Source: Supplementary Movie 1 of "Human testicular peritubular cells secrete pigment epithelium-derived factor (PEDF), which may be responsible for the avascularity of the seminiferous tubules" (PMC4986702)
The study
The authors culture human testicular peritubular cells (HTPCs), which form the wall of the seminiferous tubules and secrete the protein PEDF, and test how they interact with human umbilical vein endothelial cells (HUVECs).

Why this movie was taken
It is one of two time-lapse co-culture movies. HTPCs (left) and HUVECs (right) were seeded on either side of a chamber, which was removed after 24 h to leave a cell-free gap (given as 500 nm, probably meant as 500 µm). Single panel, transmitted light, no fluorescent marker. Coloured dots and lines are manual tracks of 10 HUVECs; colours only distinguish the cells. One picture every 20 min for about 48 h; no printed clock or scale bar. The paper describes co-cultures with a PEDF antibody (1.5 µg/ml), active or heat-inactivated by boiling; the caption does not say which condition this file shows.

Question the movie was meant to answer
How do the HUVECs move over time in relation to the gap and the HTPCs?

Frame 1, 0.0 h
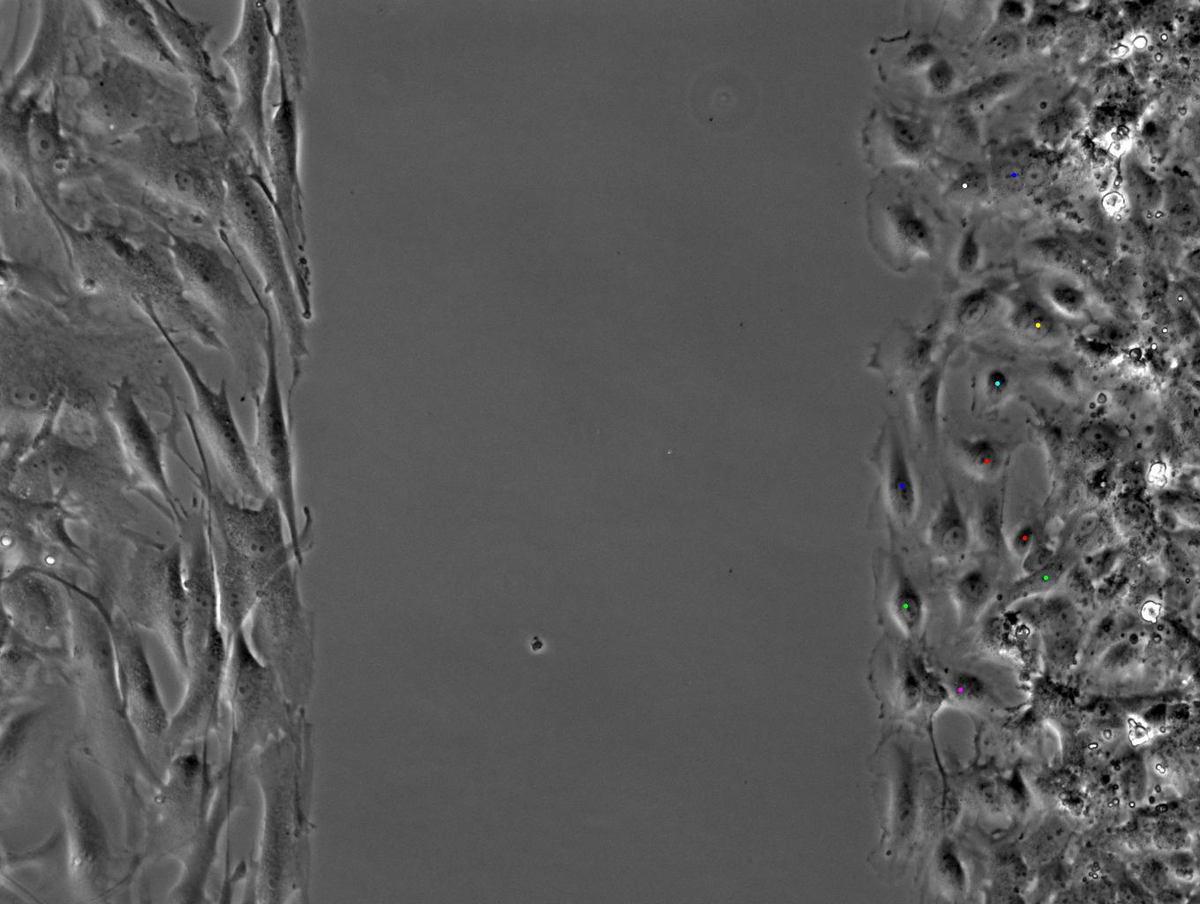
Two cell populations that neighbour each other in the testis face one another across bare substrate. Peritubular cells are smooth-muscle-like cells that wrap the seminiferous tubule, while blood vessels run just outside it; umbilical vein endothelial cells stand in for that vessel lining. HTPCs secrete PEDF, known from other work to restrain endothelial migration and angiogenesis, so the co-culture asks whether HUVECs freed from contact on one side advance toward the HTPCs or are held back. Because the antibody condition is not stated, neither outcome can yet be assigned to active or blocked PEDF.

At the start, neither population has colonised the gap. The HTPCs are long, overlapping spindles, and those at the margin lie mostly parallel to it, probably still following the removed chamber wall. The HUVECs are shorter and more rounded or polygonal. Several at their front already spread thin, broad lamellae onto the free surface, suggesting the edge cells are beginning to polarise. Farther back they are densely packed among phase-bright rounded cells and debris, probably dying, dividing or poorly attached cells. The ten tracked HUVECs include edge cells and others a few rows behind, so their paths can show whether movement extends beyond the leaders.

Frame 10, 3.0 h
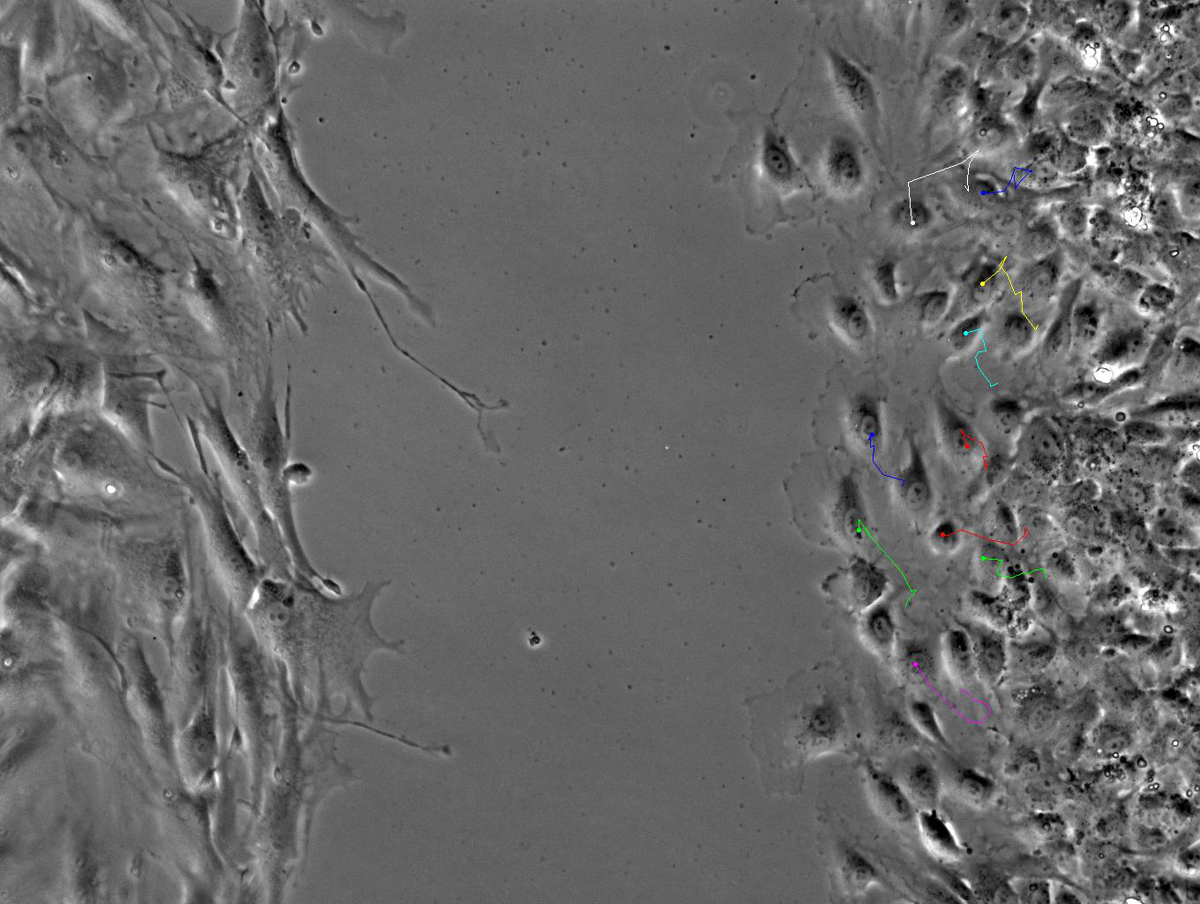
Both populations are now invading the gap, in different ways. The HUVECs advance as a loose sheet: edge cells push broad, ruffled lamellae onto free substrate, probably by Rac-driven branched actin, and their nuclei follow. All ten tracked cells end nearer the gap. Several followers travel at least as far as the leaders, so the movement extends beyond the edge, as cells behind use the space that opens. Paths also turn along the front, and one cell loops back before advancing, so directionality is imperfect. The abrupt jump in one upper track may be a tracking error.

The HTPCs reach out as individuals. One margin cell spreads a fan early; after about 2 h, thin processes extend quickly, one ending in a small branched tip, probably exploring for adhesion, while most cell bodies stay near the margin.

The populations remain far apart, so release from crowding could explain this advance without any PEDF effect.

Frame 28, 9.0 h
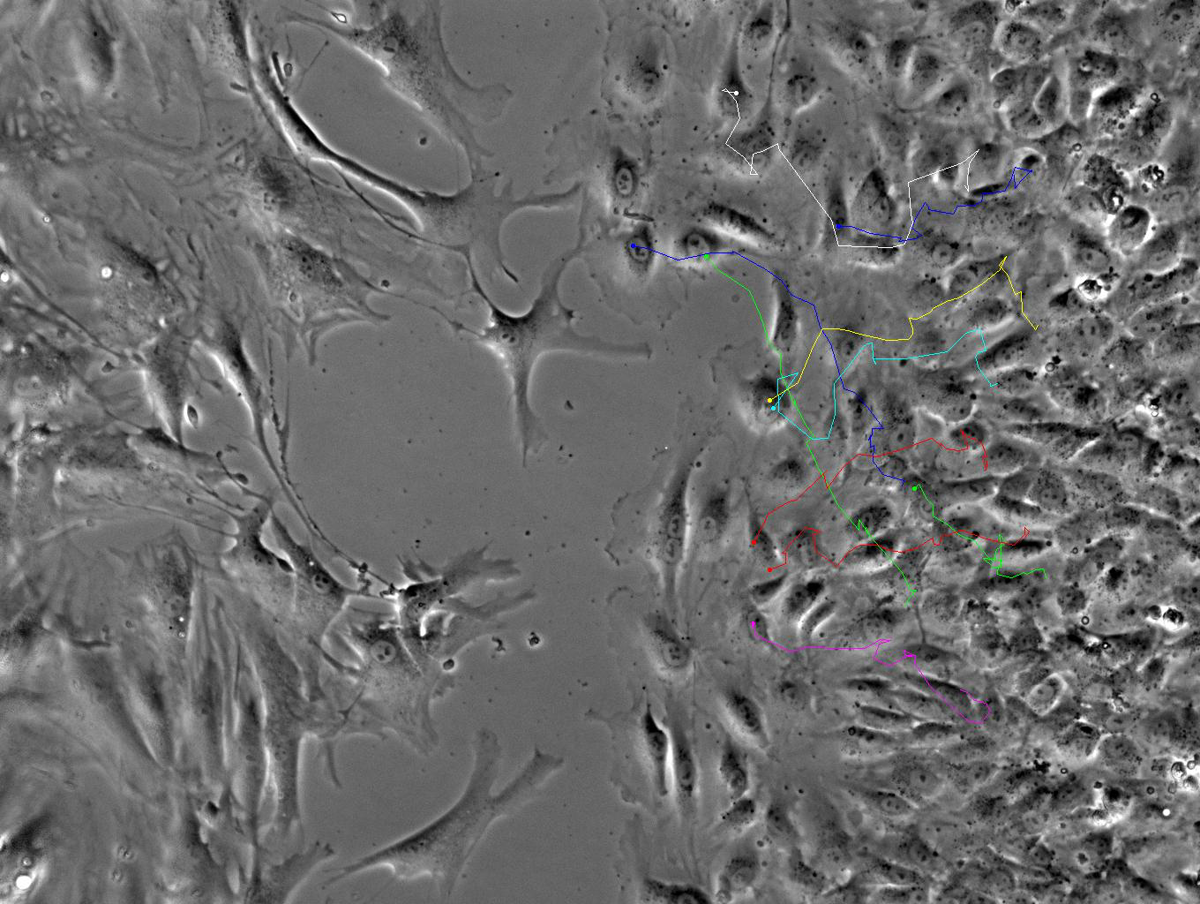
The HUVEC sheet keeps migrating, and the HTPCs have begun moving whole cells into the gap, leaving only a narrow strip where the upper fronts approach. The HTPC that had sent out a long process pulls its body forward, leaves the margin by about 8 h and becomes star-shaped, probably as competing protrusions replace one leading edge. A spindle-shaped HTPC also enters the lower gap.

All ten tracked HUVECs have moved farther toward the HTPCs. Two leaders first travel along the front, then turn into the gap; one now sits just short of HTPC processes, though contact is unclear. Followers fill in behind, while one rear cell lingers before advancing after 7 h, probably once neighbours make room. Two tracks now end almost on one cell, so their identities are uncertain.

A tracked HUVEC rounds at 7 h and respreads by 8 h, and an HTPC rounds at 8 h; both may be dividing. HUVECs show no retreat from nearby HTPCs, but slower migration under PEDF cannot be judged without a control.

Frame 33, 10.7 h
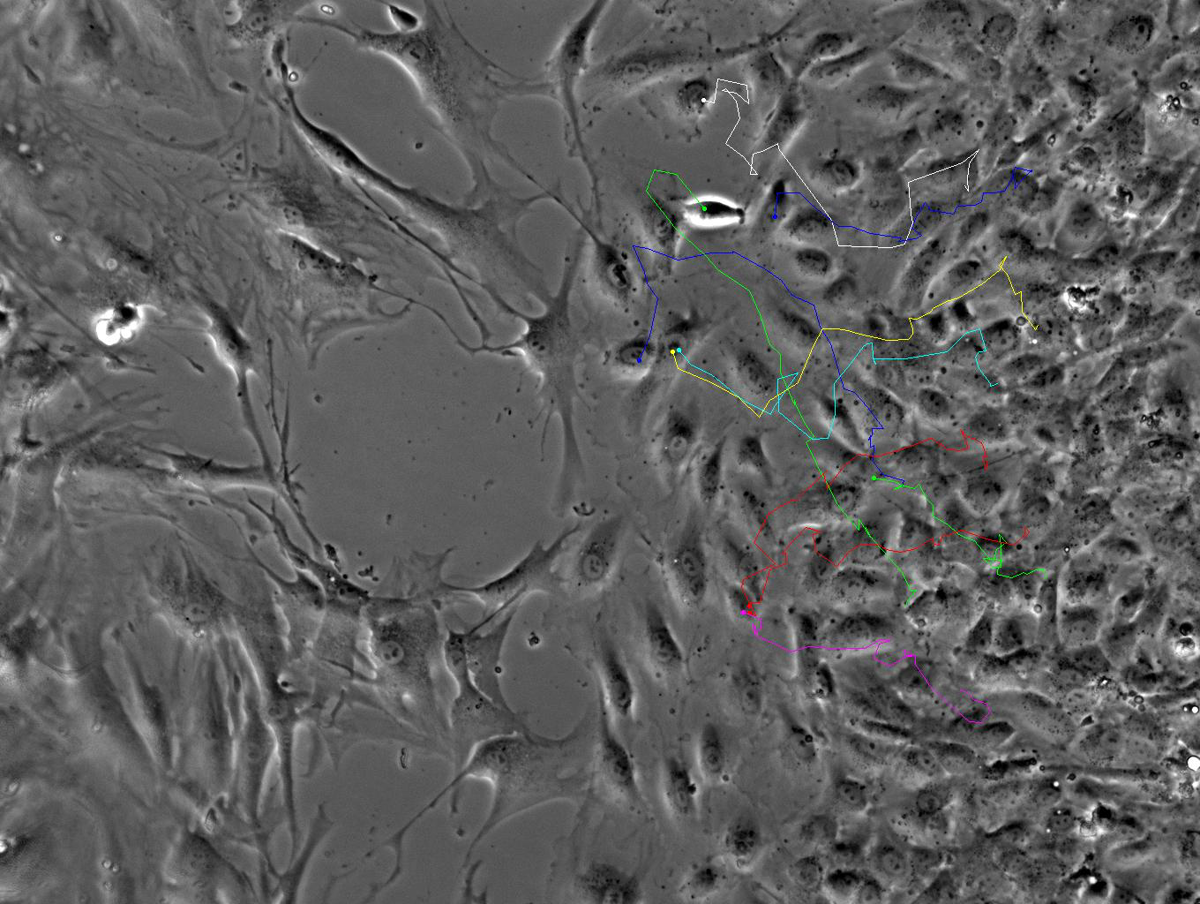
The two populations now meet at several points, leaving enclosed cell-free pockets where the gap was continuous, and migration changes near these contacts. The star-shaped HTPC loses its arm toward the HUVECs and becomes elongated along their front. The foremost HUVEC stops approaching the HTPCs and travels along the boundary, while another leader advances, then turns back and abruptly contracts into a phase-bright body at 10.7 h. This resembles contact inhibition of locomotion, probably through local Rac loss and Rho-driven contraction, but contraction before mitosis could also explain the bright cell. It qualifies the earlier report of no retreat, without implicating PEDF.

Where substrate is still free, HUVECs keep advancing, including the cell shared by two tracks. Three lower tracks converge with little forward gain, so their identities are doubtful too. A follower rounds at 10.3 h and two small adjacent cells replace it by 10.7 h, so division is probably helping fill the sheet. A rounded HTPC behind its margin may be dividing or dying.

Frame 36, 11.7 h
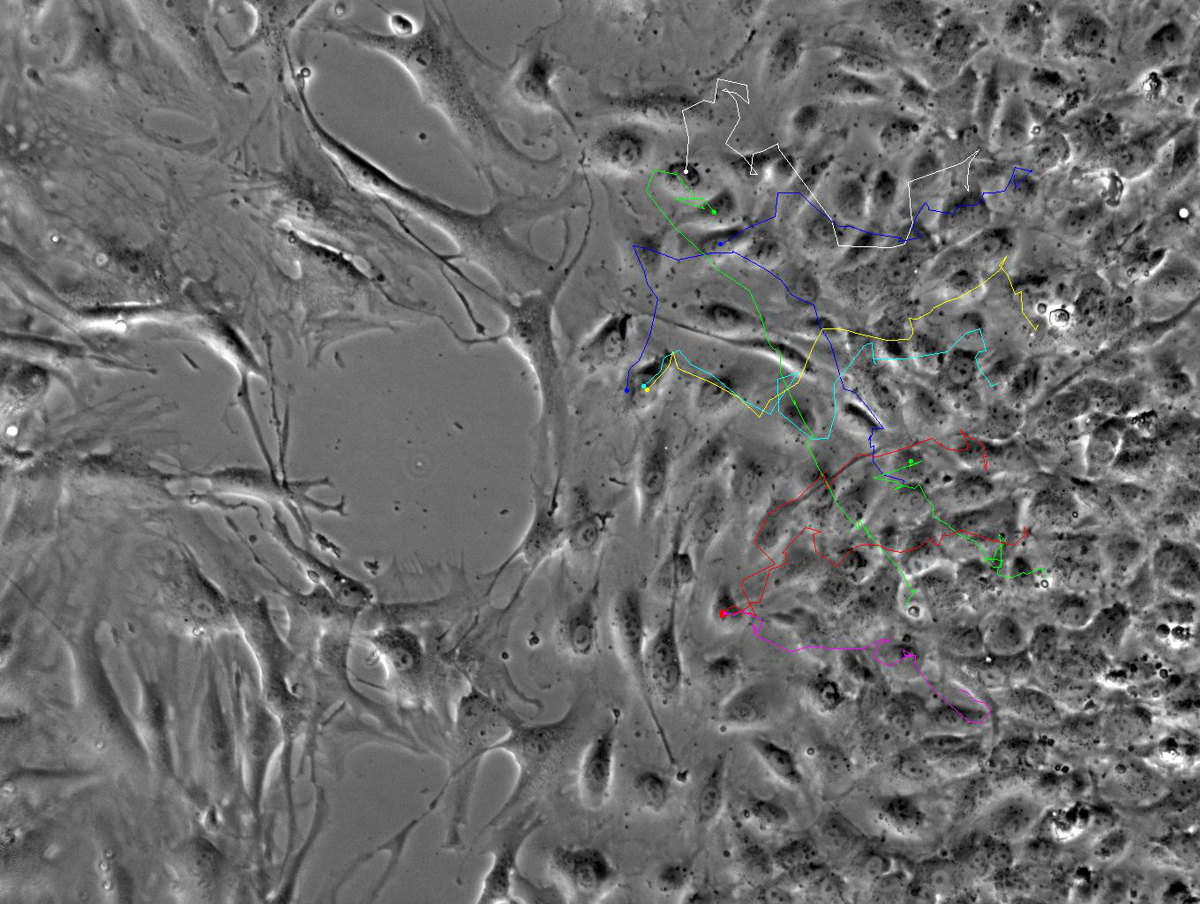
The HUVEC front is now being filled by division as well as migration, while free substrate shrinks to pockets. The phase-bright leader becomes lobed at 11.0 h and flattened cells lie there by 11.3 h, so its contraction was more probably mitotic than the contact-inhibition collapse favoured earlier. A neighbour gives a clearer case: it rounds at 11.0 h, appears as paired bodies at 11.3 h and has flattened by 11.7 h, as adhesions loosened for mitosis re-form. The rounded HTPC has also respread by 11.0 h, which argues against death.

The foremost HUVEC briefly contracts, then elongates and keeps moving along the boundary. The cell shared by two tracks still closes on the HTPCs, while one lower tracked cell drifts back, so contact does not stop all advance. The HTPC bordering the large pocket stretches into a smooth concave arc, probably under actomyosin tension between adhesions, while another extends a branched process into the pocket.

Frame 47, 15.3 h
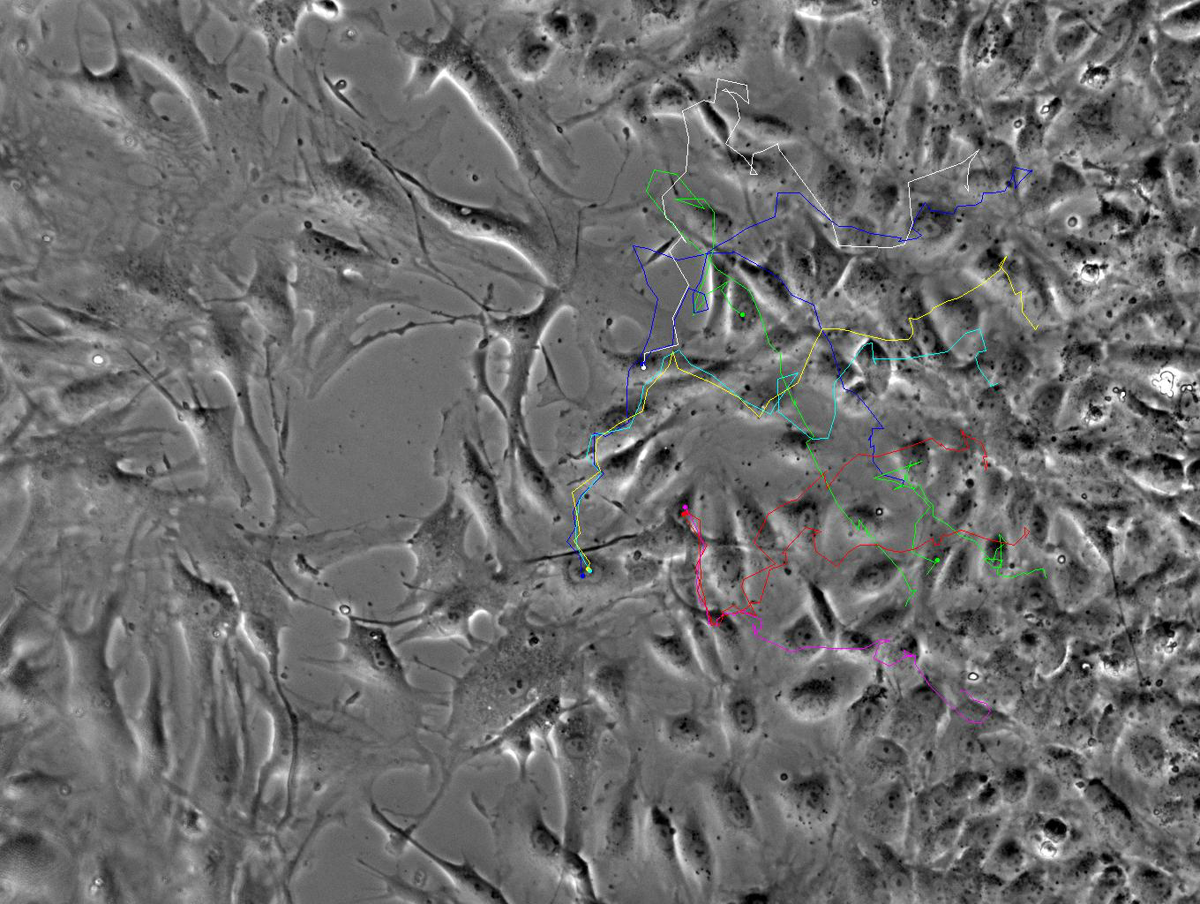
The HUVEC sheet stops advancing as a whole, and its edge cells turn to moving along the HTPC boundary. Rows well behind the front, which had moved toward the HTPCs since the start, lose their net forward motion after about 11.7 h while cells nearer the boundary still press forward. A stall that appears first in the rear rows suggests fading drive or a filled sheet, as well as any effect of contact. The foremost cell travels far along the HTPCs with little forward gain, an upper pair of tracks follows the same way, and a lower cell, almost still until about 13 h, moves along the front in the opposite direction. Two other tracked cells drift back. Contact probably suppresses protrusion toward the HTPCs at the edge while lateral protrusions persist. The ten tracks now end on about five positions, so they no longer report ten independent cells.

The HTPC that formed the concave arc releases its lower attachment and becomes star-shaped by 14 h, then elongated with fine arms. Short spindle cells of uncertain type occupy the edge it left, and the large pocket shrinks but stays open.

Division continues near the front: one cell is rounded at 12.0 h, paired at 12.3 h and flattening by 12.7 h; another is rounded at 13.0 h, paired at 13.3 h and no longer bright by 14.0 h.

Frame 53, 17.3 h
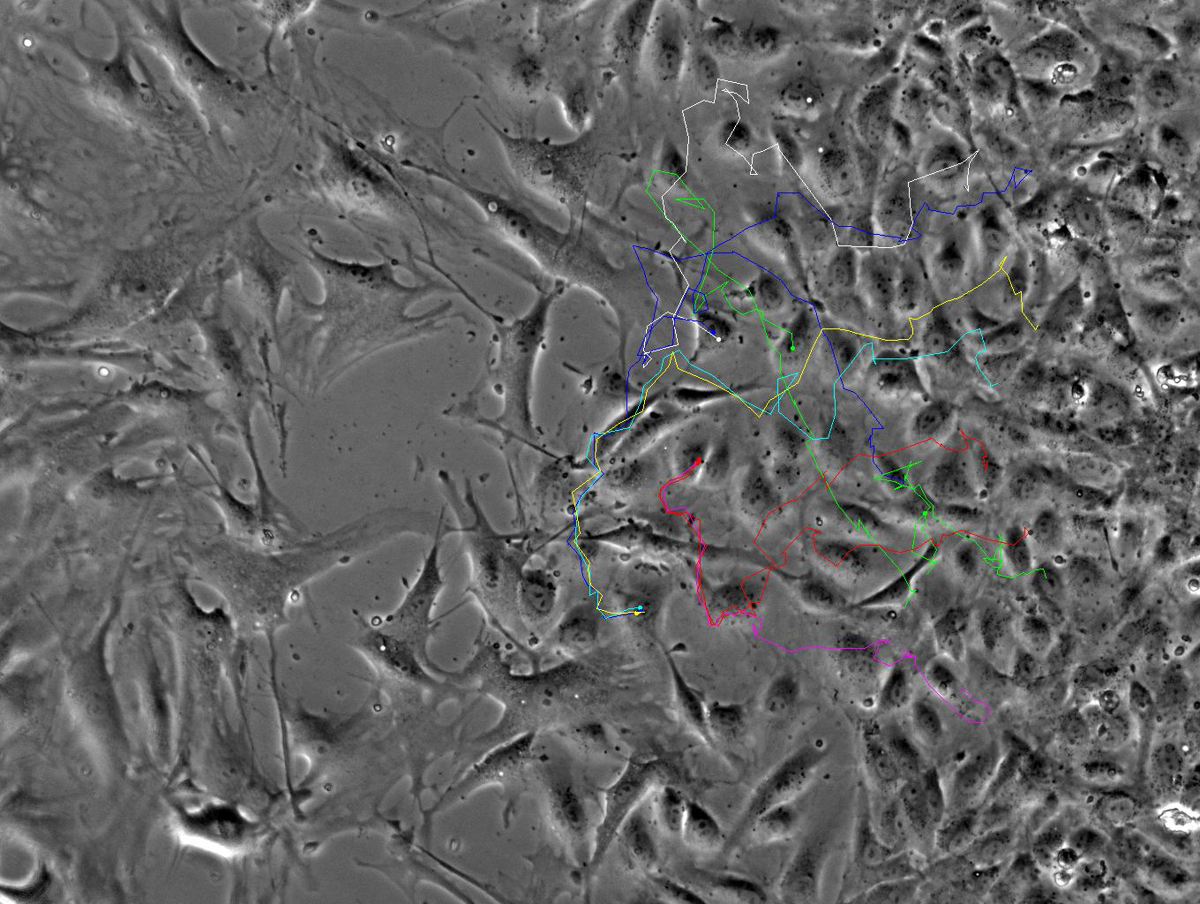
The tracked HUVECs near the boundary have turned from travelling along the HTPCs to moving back into their own sheet. The foremost cell continues along the boundary until about 16.3 h, then turns away. The upper pair circles and ends farther back, and the lower cell makes a short approach before veering away. Repolarisation after contact fits, but so does random turning in a confluent sheet. The large pocket stays open, even widening slightly on its HUVEC side as the short spindle cells there shift, so lack of space alone does not explain the stalled advance. PEDF still cannot be assigned a role.

The HTPCs keep remodelling: an upper elongated cell shifts toward the HUVECs and becomes broad and star-shaped by 17.0 h, and another is strongly phase-bright at 17.3 h, probably contracting.

A HUVEC behind the front rounds at 16.3 h, is paired at 16.7 h and flattens by 17.0 h, indicating division. Another is contracted at 16.7 h and has respread by 17.3 h, without resolved daughters.

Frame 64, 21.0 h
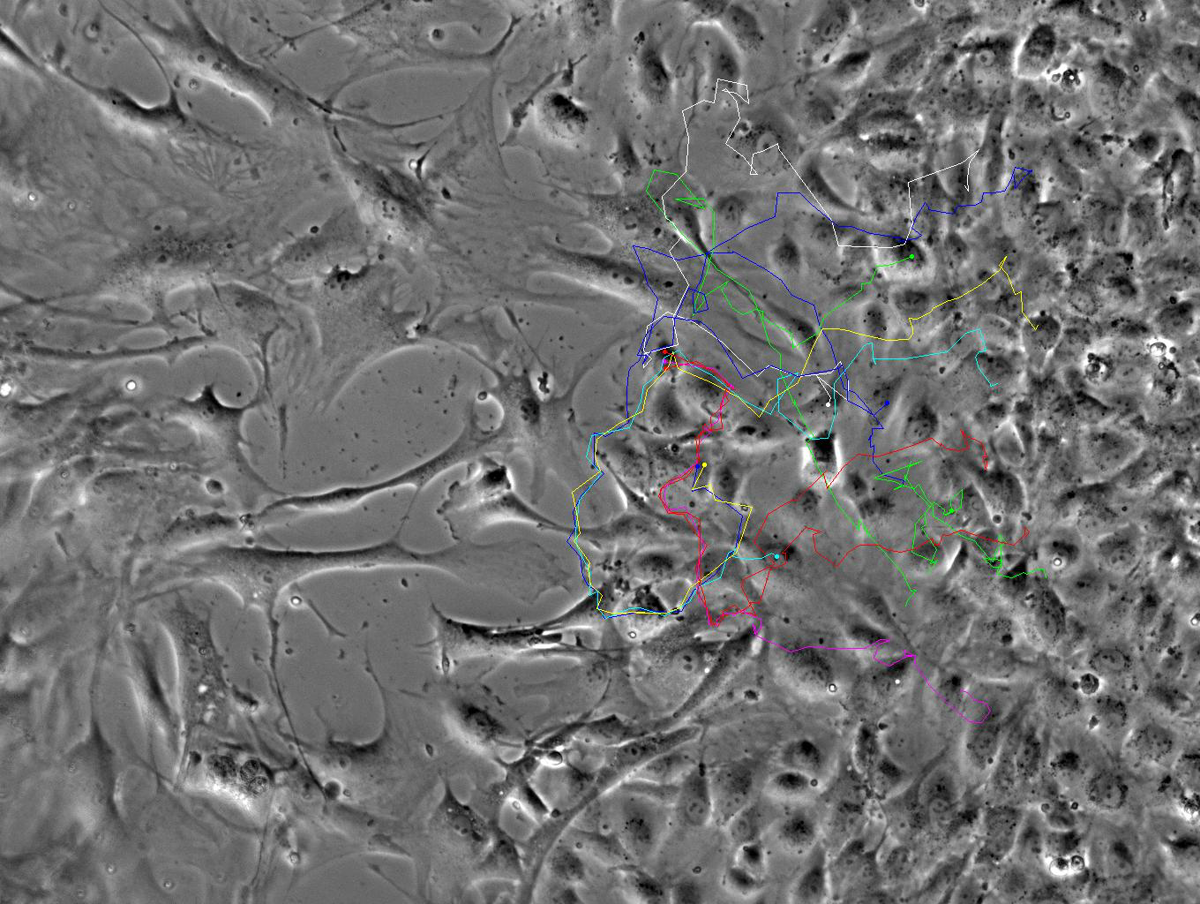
The HUVECs now proliferate as they rearrange within their sheet, while the HTPCs take up more of the remaining space. The cell carrying the upper pair of tracks moves back from the boundary, contracts at 18.7 h, is fully rounded at 19.0–19.3 h and flat by 19.7 h; its tracks later separate, probably onto two daughters. Another tracked cell deeper in the sheet appears as bright paired bodies at 20.3 h. Near the boundary a third cell rounds at 20.3 h, is paired at 20.7 h and flat by 21.0 h, so division is well supported. The former foremost cell keeps moving inward, but its three tracks split without visible rounding, so they may have been reassigned. The lower pair instead returns toward the HTPC boundary, beside the dividing cell, so contact has not imposed a lasting retreat on it.

From about 18.3 h, HTPCs extend long arms across the large pocket, and by 21.0 h these subdivide it, probably anchored at adhesions and under actomyosin tension. The persistently bright HTPC farther back does not recover cleanly: by 20.0 h it holds two dark, rounded bodies that turn granular by 20.7 h without flattened daughters, which suggests degeneration rather than division. Elongated cells of uncertain type contract and shift along the boundary; one rounds at 19.0 h and has respread by 19.3 h. HTPC extension, rather than HUVEC advance, now does most of the bridging; this does not isolate a PEDF effect.

